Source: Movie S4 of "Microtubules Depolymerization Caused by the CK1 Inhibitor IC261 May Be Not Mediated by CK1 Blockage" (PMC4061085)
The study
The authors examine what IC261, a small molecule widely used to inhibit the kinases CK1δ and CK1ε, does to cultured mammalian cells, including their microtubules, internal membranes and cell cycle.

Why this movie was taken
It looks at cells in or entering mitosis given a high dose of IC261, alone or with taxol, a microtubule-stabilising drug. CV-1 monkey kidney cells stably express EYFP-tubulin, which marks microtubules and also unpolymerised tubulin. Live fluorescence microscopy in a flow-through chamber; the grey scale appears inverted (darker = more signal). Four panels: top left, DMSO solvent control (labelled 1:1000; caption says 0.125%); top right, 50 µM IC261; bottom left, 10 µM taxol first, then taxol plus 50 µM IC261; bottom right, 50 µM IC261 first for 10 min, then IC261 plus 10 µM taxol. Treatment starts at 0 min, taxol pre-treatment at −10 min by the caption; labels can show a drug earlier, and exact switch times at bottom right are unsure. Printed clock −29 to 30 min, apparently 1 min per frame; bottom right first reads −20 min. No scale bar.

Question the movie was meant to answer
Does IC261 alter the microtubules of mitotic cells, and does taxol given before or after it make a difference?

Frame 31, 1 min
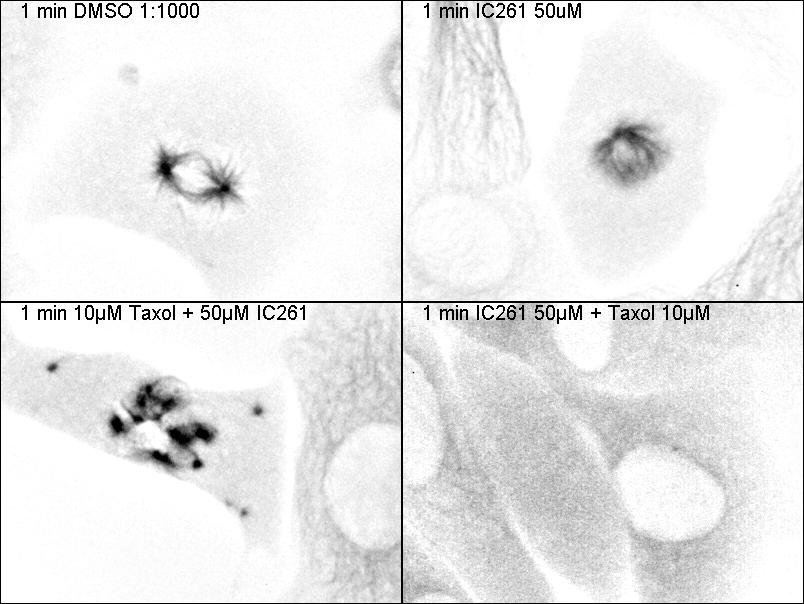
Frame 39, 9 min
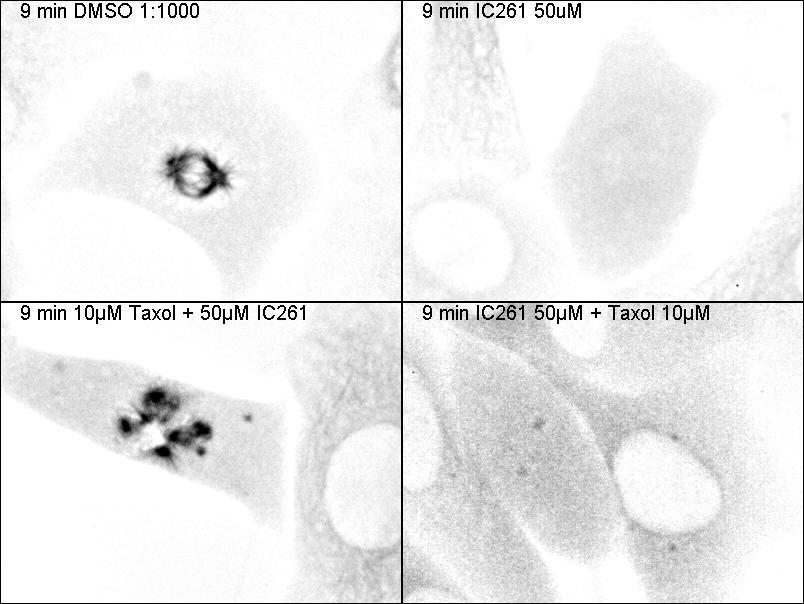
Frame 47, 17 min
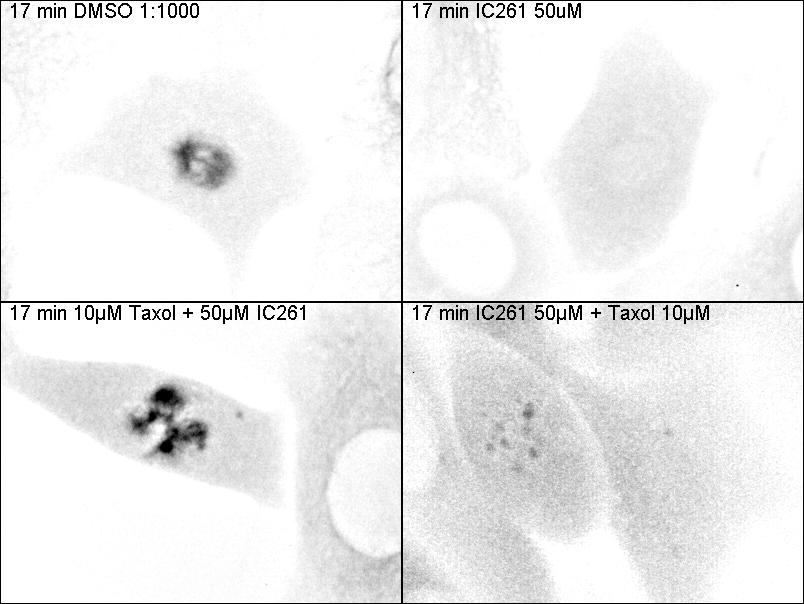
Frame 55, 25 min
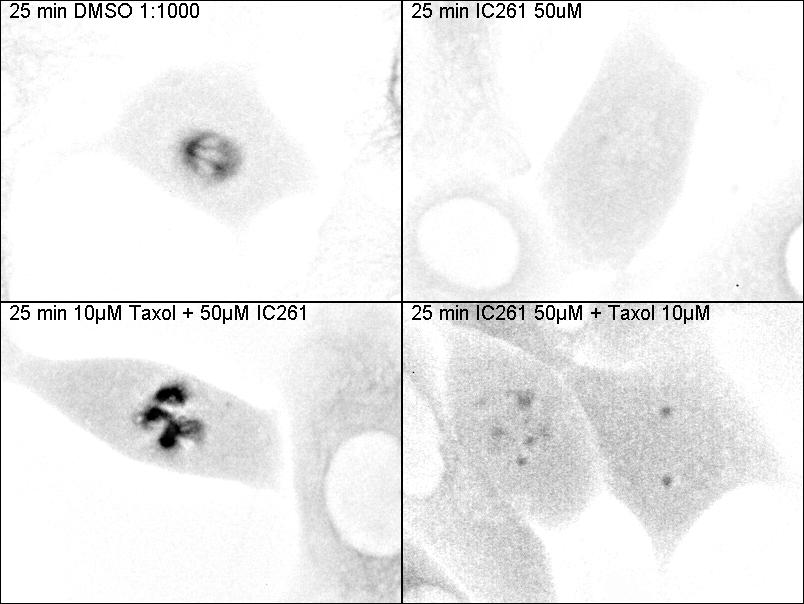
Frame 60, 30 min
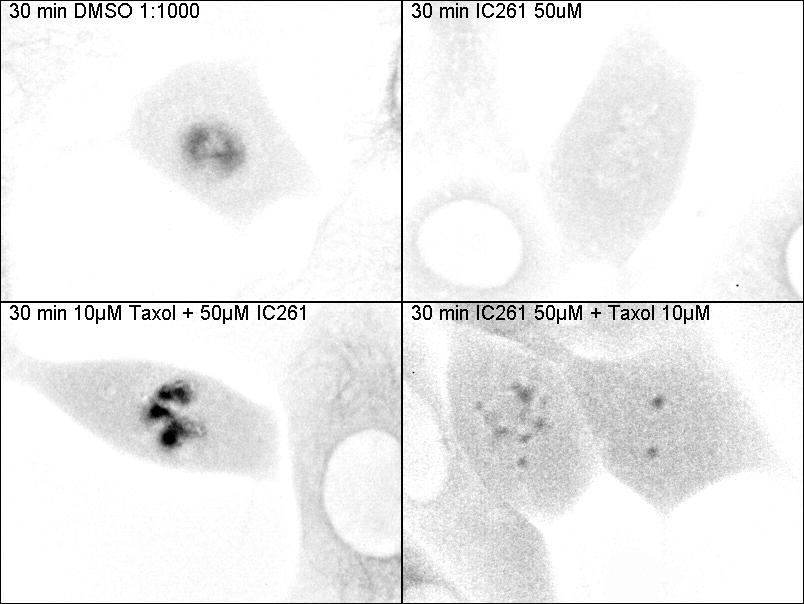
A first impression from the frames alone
Late taxol restores many tubulin foci in the cell that lost a spindle but exactly two in its neighbour. Seen: after IC261 removes all visible polymer, the first mitotic cell gains two foci by about 4-6 min. They become roughly eight or nine by 17 min, loosely ringed around the cell centre. The neighbour in the same chamber keeps only two, even 15 min or more after its nuclear boundary is lost. Known: mitotic cells can nucleate microtubules at centrosomes, near chromatin and kinetochores, and from existing microtubules. Inference: the first cell probably keeps dispersed seeds, such as kinetochore-associated stubs, spindle-pole fragments or augmin/gamma-tubulin remnants. The neighbour never built a spindle under these drugs, so it may have only centrosomal seeds. This would be a memory of earlier spindle assembly. Time since envelope breakdown is a competing explanation.

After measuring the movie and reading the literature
Many tubulin spots versus two in neighbour
When taxol was added after a microtubule-dissolving drug, one cell that had already built a spindle regained two and then many small tubulin spots, whereas its one neighbour, which entered mitosis in the drugs, showed only two; in another movie one cell with no spindle also made many spots, so the cause of the difference is open.

The interpretation first: the matched test it needs, spindle-experienced against spindle-naive cells at equal time in mitosis with centrosome and kinetochore markers and z-stacks, cannot be run here. The evidence is one cell against one.

The contrast itself is seen. IC261 dissolved the first cell's spindle until no spot could be detected for five frames (f27-31). After taxol two spots returned at about 3-5 min, then extra ones from 13 min, giving 5-7 by a strict threshold, with a dip to 3 at f48, and about 8-9 by eye. The neighbour lost its nuclear envelope at about 13 min and showed exactly two spots in 17 of 17 later single frames. Averaged frames gave 1 to 4, but this was ghosting of a moving spot. Spots as bright as most of the first cell's would usually be detected; dimmer or out-of-focus ones would not.

Memory of a spindle is not needed in general. In Movie S3, one cell entering mitosis in 3.2 µM IC261 without a visible spindle shows two polar foci, then faint extras about 10 min after breakdown and clear clusters by about 14 min. The taxol-first cell of this movie also makes many foci without an earlier spindle, although it brought interphase microtubules with it.

Other facts pull the opposite way. Spindle remnants were visible just before signal was lost, residual stubs in Movie S5 precede scattered regrowth, and the published 40 min panel, apparently later than the movie, still shows two spots in the neighbour. The S3 cell gained extras sooner than the neighbour did not, so elapsed time alone is also an incomplete answer. Yet the first cell had been mitotic for at least 33 min when its extras appeared, against 17 min of filming, or some 27 min in the figure, for the neighbour. Time, dose, missed foci, tubulin supply and individual variation all remain open. I favour centrosomes first and other sites later, at about 60%; the chromosomal or kinetochore origin of the extras is inference.

The paper already states that taxol restored tubulin at centrosomes 'and later also at several smaller MT nucleation centers', and Figure 4 row 8 shows both cells. It does not, in the passages I read, compare them. Non-centrosomal asters under paclitaxel (PMC4015978) and non-centrosomal growth after depolymerisation (PMC9323100; PMC314476) are known. This is a sound observation, largely published, with an untestable cause, and I score it low.

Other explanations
1. Memory of the earlier spindle (seed remnants), about 15%. For: a fading ring/cluster at f24-26; in S5 residual stubs are followed by scattered regrowth; neighbour still two at 40 min in the figure. Against: 1 of 1 S3 cell makes many foci with no spindle; no polymer is detected at f27-31; extras appear 13 min after taxol, not at once.
2. Hidden or dim foci in the neighbour, about 15%. For: single plane, flat cell that later rounds up, poor detection at amplitude <=10. Against: spots of first-cell brightness are mostly detectable; 2 of 2 cell-centre zones look empty in aligned averages only at that sensitivity.
3. Centrosomes out-competing other sites or limited tubulin, about 10%. For: neighbour foci are larger in signal (4,684 and 3,634 against 1,961-3,282) and its background was lower earlier. Against: backgrounds are equal by f59-60 and it still has two.
4. Taxol crystals binding tubulin (PMC2194920), <5%: two foci sit at presumed poles/nuclear rim and S3 has similar foci without taxol.
5. Display or averaging artefact: rejected for the basic contrast.

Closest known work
Nearest: PMC4061085 (source, opened, passages): same two cells; reports centrosomes then several smaller centres and displays the neighbour with two. Left as new: only the explicit cell-to-cell comparison, 1 against 1.
PMC4015978 (opened, passages): paclitaxel-treated mitotic cells form multiple asters, some non-centrosomal, starting at the cell periphery and often merging; similar structures, no prior depolymerisation. 
PMC9323100 (opened, passages): regrowth after colcemid in Drosophila cells and the statement that in S2 and human cells chromosome-driven growth is at kinetochores; drug removal rather than taxol. 
PMC314476 (opened; a synopsis of PMC317275, itself seen only as a search abstract): late non-centrosomal microtubules in fly spermatocytes, including after transient colcemid. 
PMC2194920 (opened, passages): taxol crystals mimic asters; an artefact to consider.
De Brabander et al. 1981 (in the PMC2194920 reference list) was not opened; a lead only.

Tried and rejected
Neighbour fragmenting into 3-4 foci (averaged frames): rejected as motion ghosting after single-frame tracking. Repeated frames: f1-9 held, none in the interval of interest. Bottom-left taxol-first cell: 1 of 1 makes many foci with no earlier spindle, which also speaks against spindle memory as a general need, but it carried taxol-treated interphase microtubules into mitosis, so it is not a clean test. S2 shows interphase cells only. Fixed hot pixels in S3 (x=282, y=82) and 3-11 dark-spot hits in later S3 frames make its automatic counts unreliable; I rely on the visible clusters.

